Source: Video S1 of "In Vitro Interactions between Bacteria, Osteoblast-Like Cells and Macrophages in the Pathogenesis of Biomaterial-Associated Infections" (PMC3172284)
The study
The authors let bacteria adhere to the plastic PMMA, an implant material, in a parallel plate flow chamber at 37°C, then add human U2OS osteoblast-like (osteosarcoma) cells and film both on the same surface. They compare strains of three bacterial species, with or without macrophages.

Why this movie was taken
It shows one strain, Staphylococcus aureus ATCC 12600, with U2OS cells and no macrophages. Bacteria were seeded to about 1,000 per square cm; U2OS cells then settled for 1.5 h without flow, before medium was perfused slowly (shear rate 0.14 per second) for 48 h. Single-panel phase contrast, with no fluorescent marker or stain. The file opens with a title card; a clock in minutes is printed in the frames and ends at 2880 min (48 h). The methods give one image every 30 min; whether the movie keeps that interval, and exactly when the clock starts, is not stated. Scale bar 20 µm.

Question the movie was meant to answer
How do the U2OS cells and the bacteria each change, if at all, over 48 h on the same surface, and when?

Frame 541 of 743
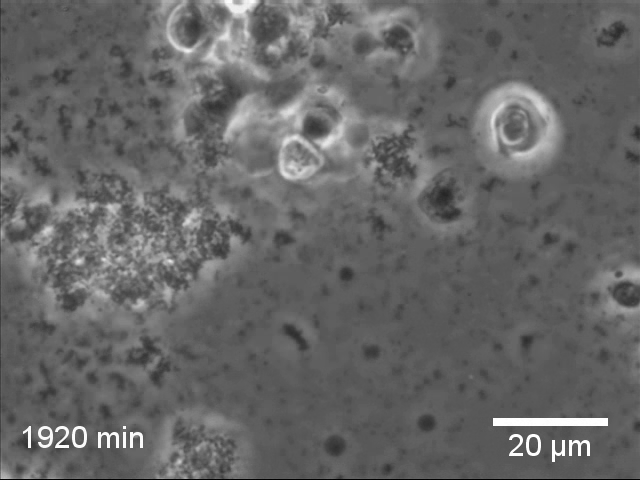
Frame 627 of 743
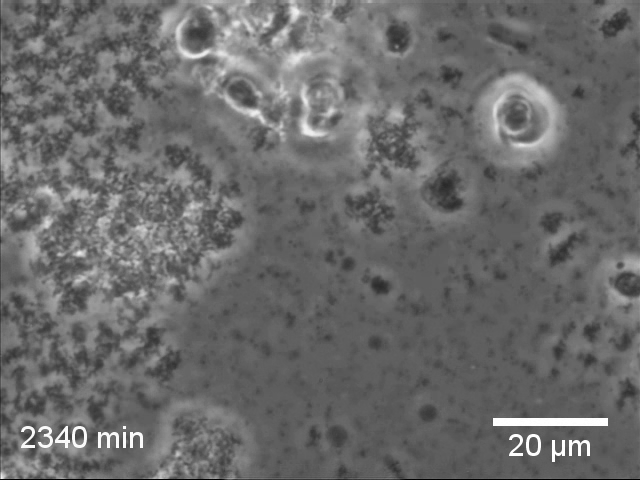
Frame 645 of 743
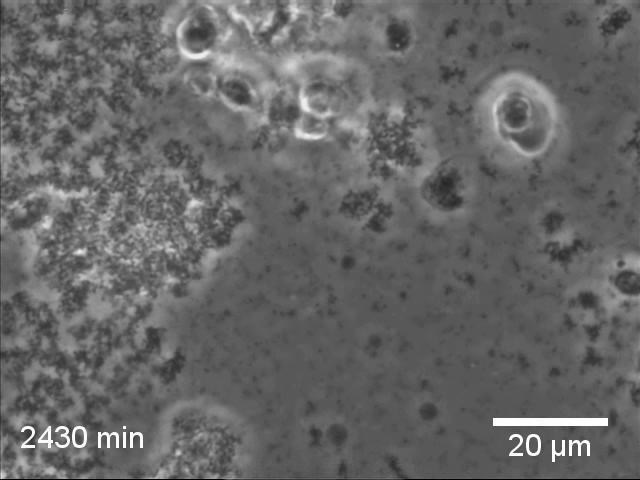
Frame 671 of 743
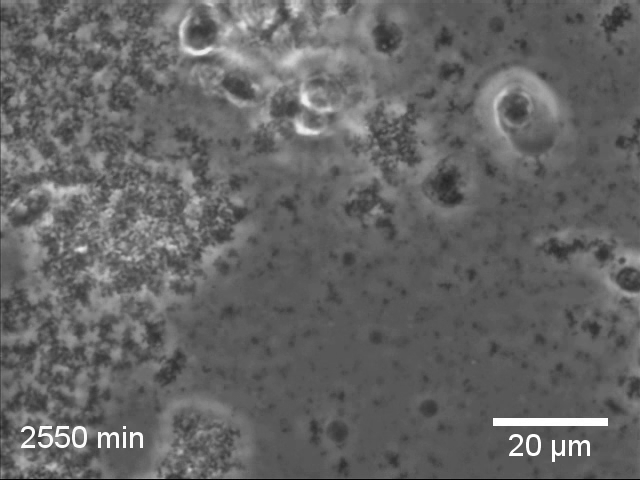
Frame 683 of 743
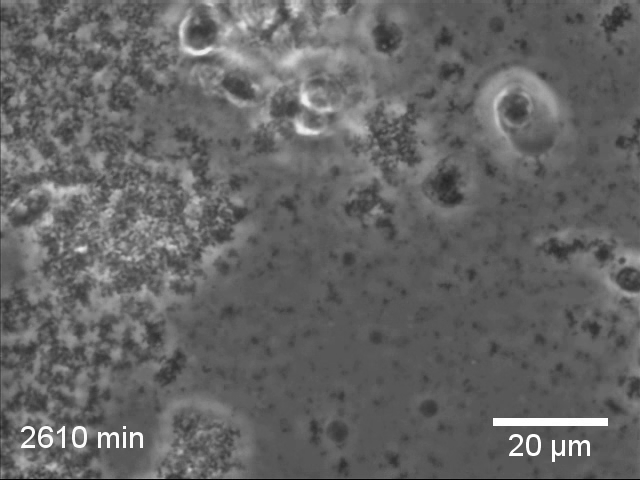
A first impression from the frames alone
A sharp, stable border separates dense bacterial cover from a sparse zone. Seen: from about 1890 min clumps thicken above, below and left of the main colony, but the plastic to its right stays sparse. The border runs obliquely from the colony's tip and holds its position to 2820 min even as specks inside the sparse zone rearrange. Inference: simple random reattachment and growth should blur such an edge. A flow wake, a patch of different surface conditioning, deposited host material or surfactant could hold it. Proximity to the colony alone does not explain it, because the sparse zone begins right beside it.

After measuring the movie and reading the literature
Sharp, lasting edge between bacteria-rich and bacteria-poor plastic
In one filmed field, after the human cells die, clumps of Staphylococcus aureus enlarge and merge on the left of the view but stay small on the plastic right beside it, leaving an edge that keeps its place for about ten hours for a reason the film cannot show.

The film cannot tell why this edge exists: flow direction is unknown, nothing is stained, and there is one border in one field.

By about 24 h the U2OS cells are rounding and blebbing, and S. aureus forms a large colony, a small one and scattered specks. Between about 1740 and 2190 min the plastic above, below and left of the large colony fills, while plastic directly to its right stays sparse. The first reader's observation holds in 8 of 8 distinct late pictures. After drift correction the change takes about 5 um and the mean border position stays within 4 px (0.7 um); single rows shift by up to 3.7 um. The edge moves with the drifting surface and not with dust on the optics. The clock overstates the sampling: new pictures come only every 60-90 min.

What differs between the sides? By 2040 min object numbers per area are similar (23-24 dense, 16-22 sparse), but dense-side clumps are about twice as large. The left fills in place, without a front sweeping across it. So the border separates clumps that enlarge and merge from specks that stay small. A modest early lead amplified by local enlargement could be enough, but it does not explain why the right-hand specks stay small.

I first thought build-up had stopped on both sides. The data do not establish this. The dense measure is near its ceiling; two of three sparse boxes rise late; one of three isolated clumps grows and two shrink. Nor does the sparse zone clearly hold bacteria less well: about half its specks remain between pictures, and retention overlaps with the dense side.

A host-cell footprint is suggested by long cell cover of the sparse centre, but its western part had little, and long-covered plastic upper left became fully dense. The cell mask is crude, so this argues only against a sufficient cause. A simple wake fits poorly; an adsorbed film or defect remains possible.

Neither other movie repeats it, and neither could: one is S. epidermidis, the other ends at 24 h. The paper does not report or plot the edge in its text, Figures 1-5 or Table S1. The nearest opened paper shows S. mutans settlers of which some stay static while others merge into bounded communities. What is left is one example of such behaviours sorted across a sharp, lasting edge: real, unexplained and of modest interest.

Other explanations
1. Host footprint (material left by U2OS cells), ~0.15. For: centre and east of the sparse zone were under the cell mask in 13-14 of 25 early pictures. Against: west sparse part, at the border, ~3 of 25; top right 2 of 25 yet 0.12; upper-left pixels masked in >=10 pictures became as dense (0.393) as those masked in 1-3 (0.397). Mask includes halos, colonies and text, and part of the lower field was out of view, so this is a weak test; it argues against footprint as a sufficient cause.
2. Plastic defect or patch of different adsorbed protein or PSM surfactant, ~0.20. For: fills in place, clumps stay small on one side. Against: hour-scale retention is not consistently lower in the sparse zone (0.14-0.61 against 0.28-0.53), so plain weak adhesion is not shown. No stain.
3. Flow wake or one-sided delivery from off view, ~0.12. Direction unknown. Against a simple wake: dense cover lies above, below and left of the colony, and object numbers on the two sides are similar by 2040 min.
4. Stalled advancing front, ~0.05: no left-to-right progression.
5. Optical, focus or encoding artefact, <0.03: edge moves with the surface and not with the dust; specks resolved on both sides; colony texture steady at 16.2-17.7 late.

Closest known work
Nearest: PMC7070081 (opened, passages): S. mutans on hydroxyapatite; ~60% of settlers stay static while others grow and merge into dense communities with defined boundaries. Same: small static settlers beside enlarging, merging ones. Differs: species, sucrose/EPS, 7 h, no host cells. Left as new: in 1 field, the two behaviours are sorted to opposite sides of a ~5 um edge that lasts ~10 h.
PMC6554397 (opened, passages): Caulobacter under flow; early occupation patterns persist in the mature biofilm. Differs: motile species, faster flow.
PMC6637047 (opened, passages): S. aureus under flow, exodus, towers, drifting clumps; no stationary edge in passages read.
PMC12844980 (opened, passages): S. aureus coverage under flow in growth, exodus and regrowth phases, with plateaus; bulk coverage, not edges.
PMC12859551 (abstract only): adsorbed albumin changes adhesion strain-dependently; makes conditioning plausible, not shown.

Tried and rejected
Growth arrest on both sides as the explanation: withdrawn after a check (late rise in 2 of 3 sparse boxes, 1 of 3 clumps grows, dense measure near ceiling). Patchy seeding alone: weakened by similar object numbers at 2040 min. Footprint as sufficient cause: not supported. Advancing front and optical artefact: not supported. First density measure subtracted persistent bacteria (colony falsely fell from 0.26 to 0.10) and was discarded. Border rows y>370 in a check are contaminated by the printed clock and excluded; the leftmost lower bin in a check is edge/text affected. The dark-clump-area test failed its positive control on the big colony (28-122 px, because bright halos raise the local signal), so isolated-clump areas are only rough. Whole-frame registration was biased by fixed dust.

